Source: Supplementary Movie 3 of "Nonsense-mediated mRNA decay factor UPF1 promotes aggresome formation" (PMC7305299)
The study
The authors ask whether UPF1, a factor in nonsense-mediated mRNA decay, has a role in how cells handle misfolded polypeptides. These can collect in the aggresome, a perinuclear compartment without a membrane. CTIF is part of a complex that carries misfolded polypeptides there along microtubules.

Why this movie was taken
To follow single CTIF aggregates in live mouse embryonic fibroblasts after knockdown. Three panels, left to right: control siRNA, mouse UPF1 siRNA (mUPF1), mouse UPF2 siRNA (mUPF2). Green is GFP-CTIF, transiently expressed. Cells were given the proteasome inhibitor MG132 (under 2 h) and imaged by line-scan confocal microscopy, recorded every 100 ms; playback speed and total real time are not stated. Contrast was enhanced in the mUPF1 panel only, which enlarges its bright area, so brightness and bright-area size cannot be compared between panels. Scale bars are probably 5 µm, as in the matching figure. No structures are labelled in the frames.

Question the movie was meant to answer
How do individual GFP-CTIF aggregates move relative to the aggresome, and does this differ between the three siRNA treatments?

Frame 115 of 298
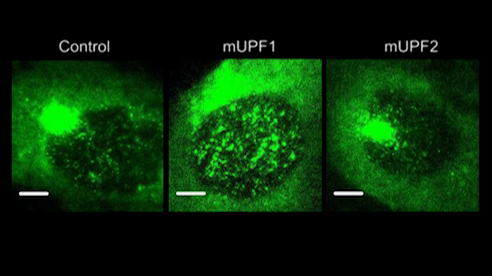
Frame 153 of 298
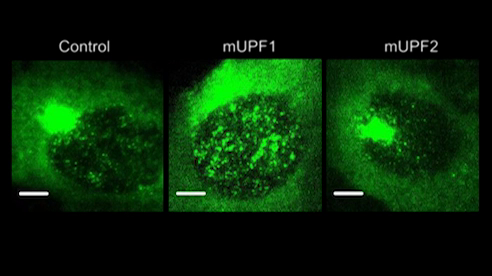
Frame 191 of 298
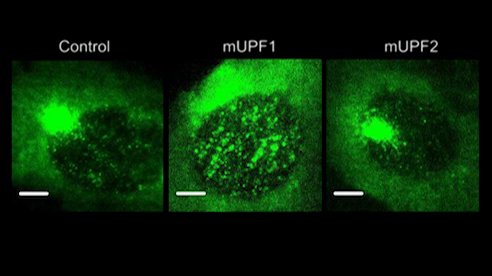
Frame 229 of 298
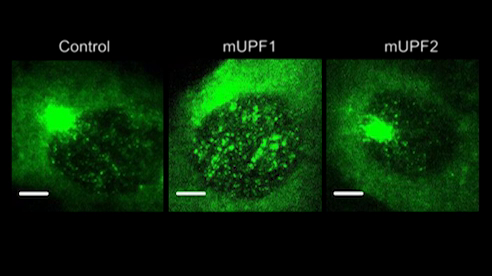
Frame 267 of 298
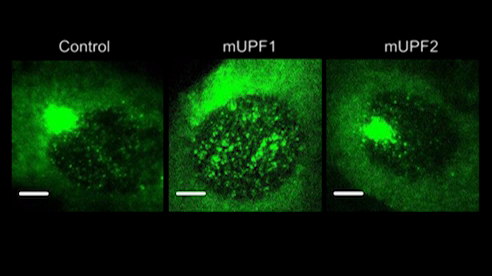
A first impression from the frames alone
CTIF puncta repeatedly gather and disperse at the same mid-oval site, like a staging point. Seen: a loose, sometimes ring-like group of puncta lies at nearly the same place around frames 94 and 119, is weaker or absent between, and is present again around 238 and 255, possibly 289. The notes record puncta moving from the low cluster toward the middle of the oval, and runs to the aggresome starting there. Inference: it may be a microtubule crossing, a local trap or a tether where cargo collects before the next run, so delivery could go in relays. The sampled frames cannot show whether the same puncta return, and chance overlap of crowded puncta is possible.

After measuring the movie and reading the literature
Busy spot on a shared aggregate route
In one control cell, small CTIF clumps sit at and pass through one spot on a shared route to the aggresome, some halting for seconds, but they stop there no more often than expected if stops fell anywhere along their paths.

The first reader asked whether GFP-CTIF puncta in the control cell gather and disperse repeatedly at one mid-oval place, as if waiting there before the next run to the aggresome.

The evidence against comes first. The rhythm is not special: the site brightens in three episodes, and the median place in the oval also has three. One of the named frames, 94, does not belong, because its group lay about 2 µm away; frames 119, 238 and 255 do match. Nor do runs stop here unusually often. Starts and ends near the site number 12, against 11.3 expected if stops fell anywhere along the same runs, and nine of nine tracker settings agree, although ends alone come close to significance at the lowest threshold. No panel of the three movies, six in all, shows fixed stations. That test has power 93% when half of stops use stations but 47% when a quarter do, so weak staging is not excluded. A convergence hub that first looked significant depended on tracking settings.

What stands is narrower. In this one cell, puncta density at (104,158) exceeds that of 98.8% of the oval, and from frame 45 the site is above the 90th percentile in 89% of frames. Drift is under one pixel. Repeated lines connect the low cluster, a neighbouring spot at about (117,168), the site and the aggresome. Ten of ten linked runs near the site head for the aggresome; three neither start nor end inside, four end inside and three start inside. Some puncta halt for seconds and then leave.

I infer a busy stretch of a shared route with ordinary stop-and-go transport, perhaps with static puncta beside it. Whether it is a microtubule crossing is untested, since tubulin was not imaged here. In Movie 1, another cell, 211 runs lie on tubulin far beyond shifted tracks, which makes a microtubule route likely. Static puncta there are not enriched on tubulin, but do not avoid it either.

Fig. 6b of the source paper plots these converging trajectories, and its Methods exclude stalled segments; Supplementary Figs 10 and 11 give only rates and a blot. Pausing and passing at intersections is established for endolysosomes (PMC5482975). What is left is one persistently occupied spot in one cell, of low interest. Tubulin imaged together with sparsely labelled CTIF would decide between a crossing, static neighbours and weak staging.

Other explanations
1. True staging point, trap or tether with relayed delivery, about 12%. For: high occupancy; tracks that halt and leave (f108-177 after 59 frames inside; f242-270 after 19) or arrive and stay (f167-245); kymograph bands joined by diagonals, read by eye; ends alone p=0.053 at one setting of nine. Against: no endpoint excess in 9 of 9 settings; 3 of 10 runs neither start nor end there; ordinary number of episodes.
2. Static puncta under or beside the route, with passing runs adding brightness, about 20%; may be partly true with the best explanation. For: dwell up to 65 frames. Against: some tracks leave toward the aggresome. An earlier reading of mine, that static puncta in Movie 1 avoid tubulin, does not hold: -2.4 vs -1.6 ± 2.2 for shifted positions, p=0.36; they are simply not enriched on it. Static puncta could also cause false starts and ends by identity swaps; not quantified.
3. Chance overlap of crowded puncta only, about 3%. Against: sustained top-few-percent occupancy and repeated lines. It may explain why f94 was grouped with the others.
4. Drift, splice or display artefact, under 1%.

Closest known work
Nearest opened: PMC5482975. Endolysosomes pass, pause, switch or reverse at microtubule intersections, with temporary pauses of 6.0 ± 8 s; it recalls Bálint et al. 2013 (not opened). Same: some cargo halts and some passes on shared tracks. Differs: membrane vesicles and crossings seen by super-resolution; here CTIF puncta, pauses of about 1-6 s, and no tubulin in this cell.
PMC7305299 (opened): same cell; plots the converging tracks, excludes stalled segments.
PMC10558514 (opened): tracks of misfolded proteins, MSD and displacement; no pause-site analysis in the passages read.
PMC5467238 (opened): no match to live-cell, trajectory or pause terms.
PMC12937800 and PMC7873188: abstracts only; run-and-pause transport, and pausing at microtubule ends in axons.
Left as new: only that one spot on a shared CTIF route in one cell is persistently well occupied.

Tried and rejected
Stations: no excess of coinciding run endpoints in 6 of 6 panels; no site excess in 9 of 9 settings.
Unusual convergence hub: 12 visits at (106,155) vs null maximum 8.1, 0 of 100 nulls; exact site centre 6 visits, p=0.055. Failed robustness: with whole-movie data p(site) was 0.15, 0.10 and 0.00 at 3.5 px linking but 0.88-0.98 at 2.5 px; in half-movies 0.25-1.0. Not claimed.
Static puncta avoiding microtubules: apparent in a check, withdrawn after the shift null.
Drift, duplicate frames, global brightness: excluded.
Limits: the linker recovers 43-50 runs at 2.5 px, 83-112 at 3.5 px and 107-177 at 4.5 px, so run counts depend on settings. Mean run speed 2.2 ± 0.7 µm/s is a little below the paper's 2.6 ± 0.8.

